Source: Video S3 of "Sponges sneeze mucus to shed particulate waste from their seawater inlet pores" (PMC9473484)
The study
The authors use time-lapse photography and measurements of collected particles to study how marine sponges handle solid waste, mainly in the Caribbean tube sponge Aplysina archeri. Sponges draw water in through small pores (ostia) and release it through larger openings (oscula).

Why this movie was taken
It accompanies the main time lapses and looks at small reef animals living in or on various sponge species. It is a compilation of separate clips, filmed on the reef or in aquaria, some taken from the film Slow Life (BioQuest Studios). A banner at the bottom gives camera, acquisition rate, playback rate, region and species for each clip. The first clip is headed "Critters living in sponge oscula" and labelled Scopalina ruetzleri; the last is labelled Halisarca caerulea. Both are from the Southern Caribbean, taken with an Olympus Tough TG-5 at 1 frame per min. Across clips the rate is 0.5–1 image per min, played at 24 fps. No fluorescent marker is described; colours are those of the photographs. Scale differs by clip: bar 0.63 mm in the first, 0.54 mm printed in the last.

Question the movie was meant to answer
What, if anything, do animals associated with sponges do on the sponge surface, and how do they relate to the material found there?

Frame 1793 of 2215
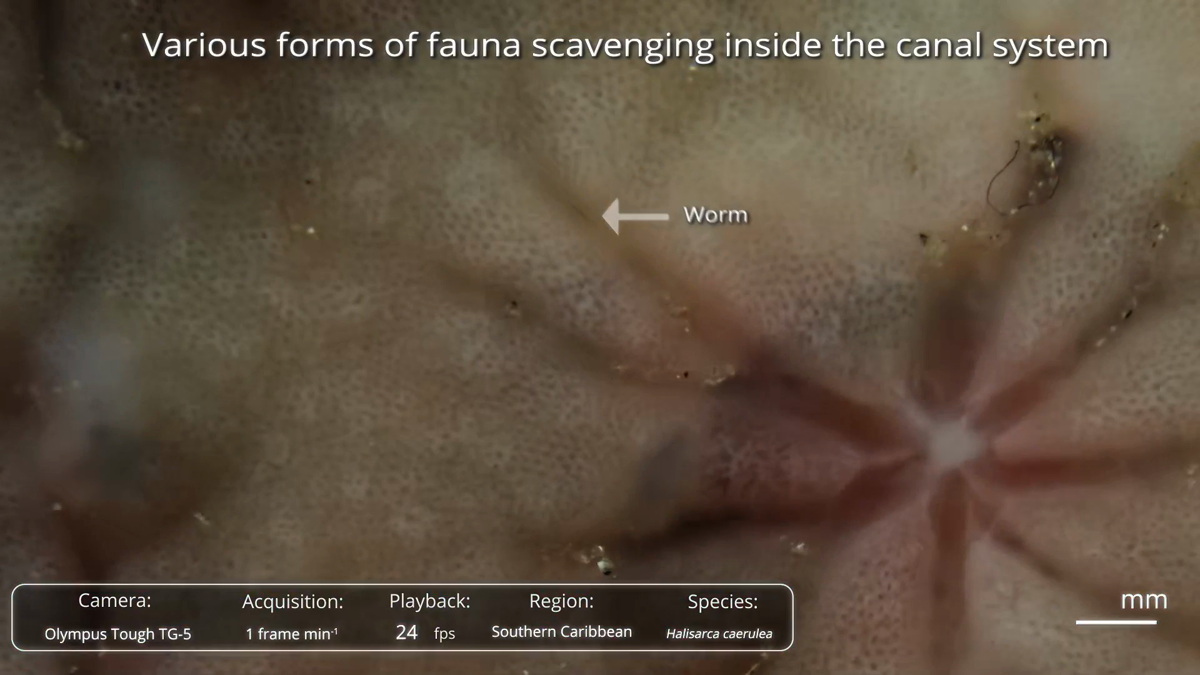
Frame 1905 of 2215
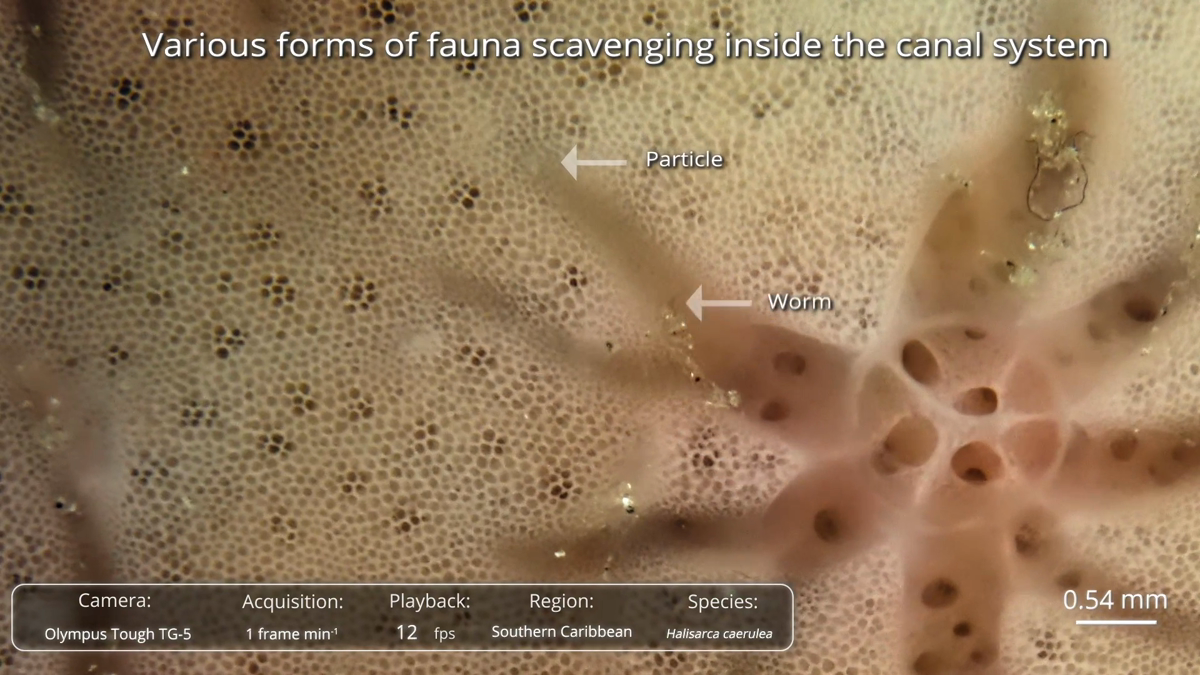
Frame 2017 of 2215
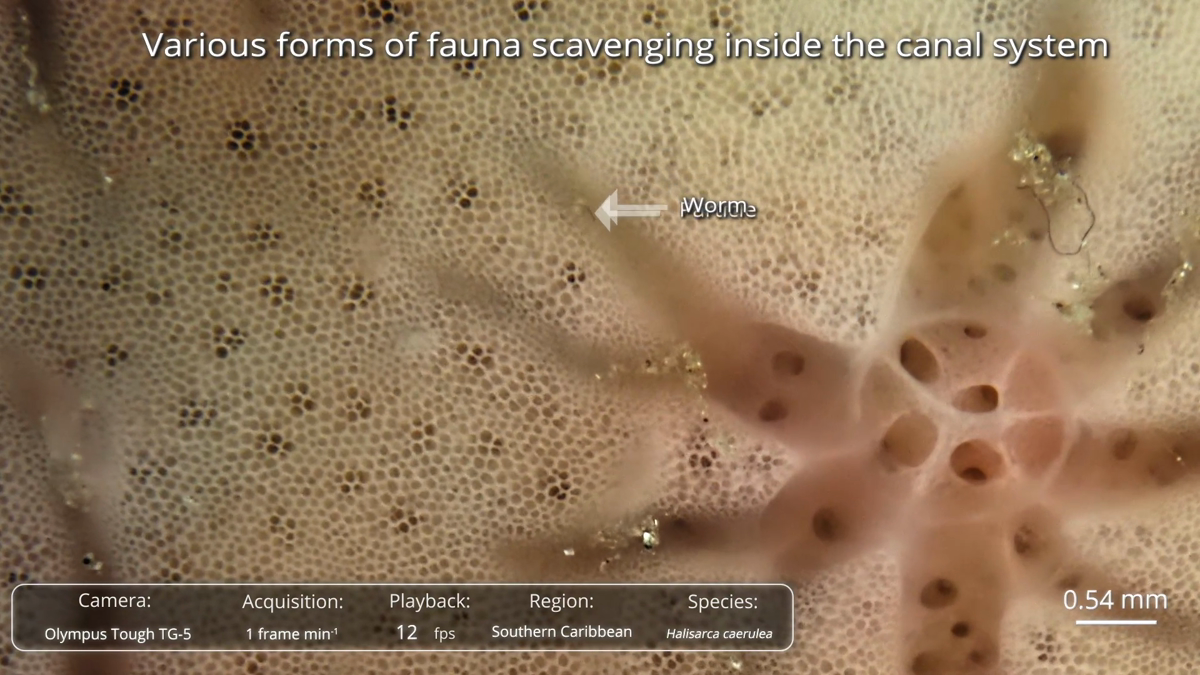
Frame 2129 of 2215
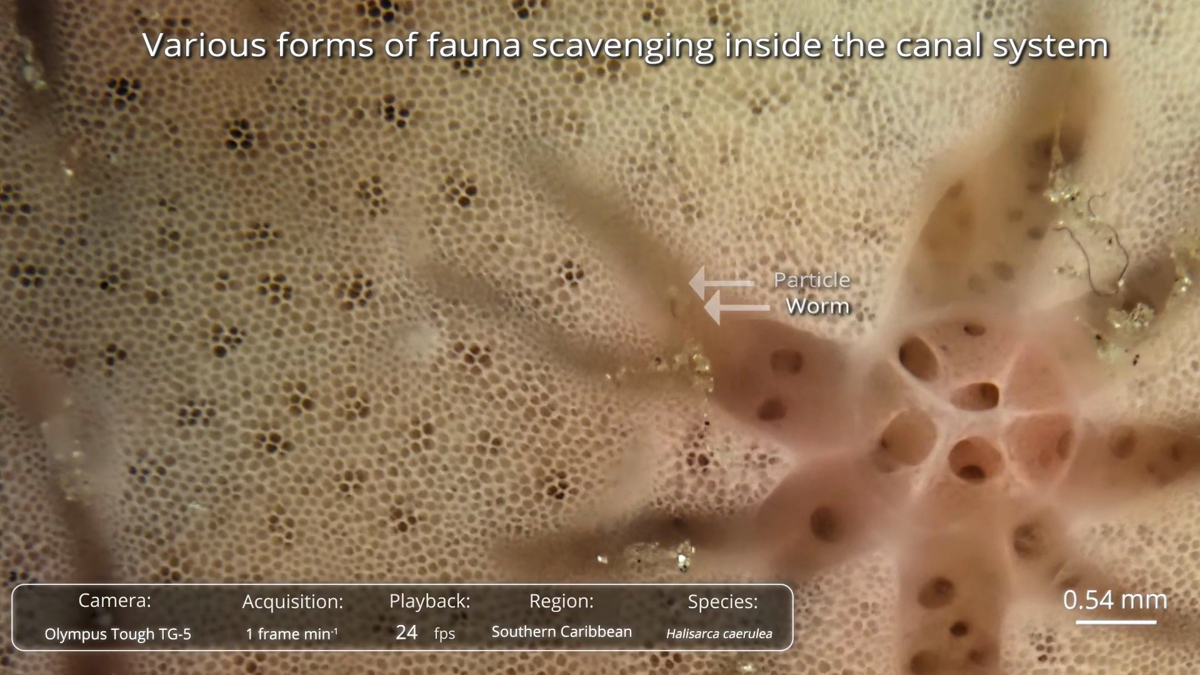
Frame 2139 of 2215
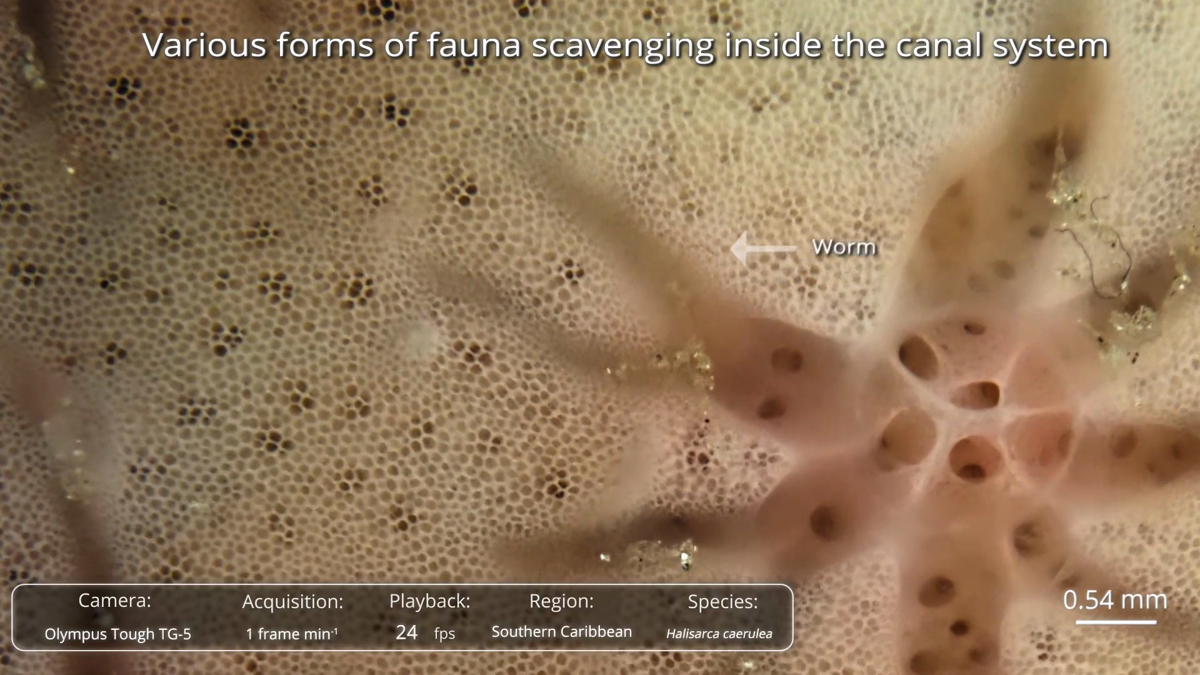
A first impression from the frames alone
Scattered grains gather into discrete clumps, and separate clumps travel in different directions on one sponge. Seen: grains strung along canals early in the clip become tighter clumps by about 2059-2129. The clump beside the lowest canal slides several tenths of a millimetre along the canal toward the osculum, while the distant raft moves the opposite way. Inference: the surface may be divided into separate transport lanes that end in local collection points, so the material is concentrated before any animal takes it. Contraction shifts the clumps but does not remove them.

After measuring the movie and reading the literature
Halisarca surface carries grains in several directions
On one patch of one encrusting sponge, bits of debris ride slowly over the outer skin in several streams heading different ways; neighbouring streams often draw closer, but the clumps themselves do not tighten, and most recognisable debris stays on through one contraction.

Two parts of the finding fail or stay untested. Clumps do not generally tighten: followed grain by grain, spacing is nearly constant in 6 of 9 groups and shrinks in 3, one of them with only two pairs. Streams do not converge as a field: 15 of 36 group pairs draw closer. Whether material is concentrated before animals take it was not tested, and neither were water flow, slope or mucus.

What stands is that grains on one Halisarca caerulea move over the skin in different directions. In the uncontracted stretch (frames 1857-2133, about 176 min by the banner), six skin patches shift by no more than about 6 px, while grains travel 50-150 px. All 9 groups move coherently. Six head broadly down the picture, two go left and up, and one goes right; the upper-left stream covers up to 986 um and the lowest clump up to 635 um in a nearly opposite sense. Group medians are 2.7-5.7 um/min. Grains pass over ostia that stay in place, and one raft crosses a porous ridge between canals, so this is not flow within one canal.

Gathering is local. Of 7 neighbouring group pairs, 6 draw closer, two only weakly, and 1 separates. At the right, the nearest distance between two streams falls from 1157 to 291 um. Rafts meet more than they condense. Fixed lanes with fixed end points are not supported: a raft changes canal, and only 5 of 9 groups end on skin less porous than most rotated paths would reach.

The clip ends with one contraction. Recognisable material persists in 5 of 6 places compared; in the low clump the brightest grain is no longer recognisable.

The best reading, at 0.65, is surface transport of debris in a shared layer. The driver is unknown; flow and slope remain open rivals, the latter because most groups go down the picture. The source paper already reports this kind of transport, with converging paths and clumps, in Aplysina archeri, and mentions similar shedding in Chelonaplysilla. I found Halisarca only in a cited title and in the movie banner. My tracking failed in those other movies, so repetition there rests on sight and the authors' labels.

What is added is one measured Halisarca, slower than the speeds printed for Aplysina if the scale bar and frame rate are right, keeping most debris through one contraction. Beads over several whole animals, with flow measured near the skin through several contractions, would decide it.

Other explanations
1) Skin stretch or contraction carrying the grains. FOR: skin shifts strongly outside the stable stretch and may explain early tightening. AGAINST: six skin patches move no more than about 6 px against 50-150 px. Probability as main cause 0.03.
2) Water flow dragging a loose veil. FOR: not measured, so open; local inflow and outflow could steer streams. AGAINST: slow steady motion and persistence through a contraction in 5 of 6 places. Probability 0.15.
3) Gravity or slope. FOR: 6 of 9 groups head down the picture (-35 to -99 deg). AGAINST: 2 of 9 go left and up. Orientation and relief unknown. Probability 0.1.
4) Movement by worms. FOR: worms labelled nearby. AGAINST: coherent motion of whole rafts, and of grains with no worm visible. Probability 0.04.
5) Transport inside canals or just under transparent skin. AGAINST: grains cross ostia fields and a ridge; depth not measured. Probability 0.03.

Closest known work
Nearest: PMC9473484 (source, opened). Same: particles carried over the skin in streams that meet and form clumps. Differs: species; clumps shed at contraction there; speed 2.0 um/s mean, range 0.15-5.86, against group medians 0.05-0.09 here, below its mean 20-40 fold but below its slowest value only about 2-3 fold, and dependent on printed scale and rate. Left as new: the same kind of motion measured in one Halisarca, with most material kept through one contraction.
PMC12626907 (opened in passages): ciliated Oscarella moves beads in one common direction; suggests pseudopodial 'walking' for sponges without surface cilia.
PMC4188633 (opened in passages): collects detritus from the sponge surface in a study including H. caerulea; no surface motion in passages read.
PMC5694653, PMC5457416, PMC4358696: abstracts only.

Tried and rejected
Tightening inside clumps: absent in 6 of 9 groups, present in 3 small or weak ones (fixed cohorts in a check agree: 306 to 315, 301 to 302, 352 to 349 um). General convergence: 15 of 36 group pairs close. Pooled nearest-neighbour distance fell only slightly, 138 to 119 and 101 to 97 um, on few grains. Bright-pixel count and spread per region: rejected, as the ostia-only control changed as much (24 to 643 px). Streams seeking pore-free skin: mixed, 5 of 9 groups, and biased by where grains are detectable. Automatic tracks in the other movies: rejected, skin or zoom motion and false links; so there is no measured positive control in Aplysina. One Aplysina grain followed by eye in a check looked several times faster than here; not used as a measurement. Many static or label-following tracks in a check are false and were filtered out.

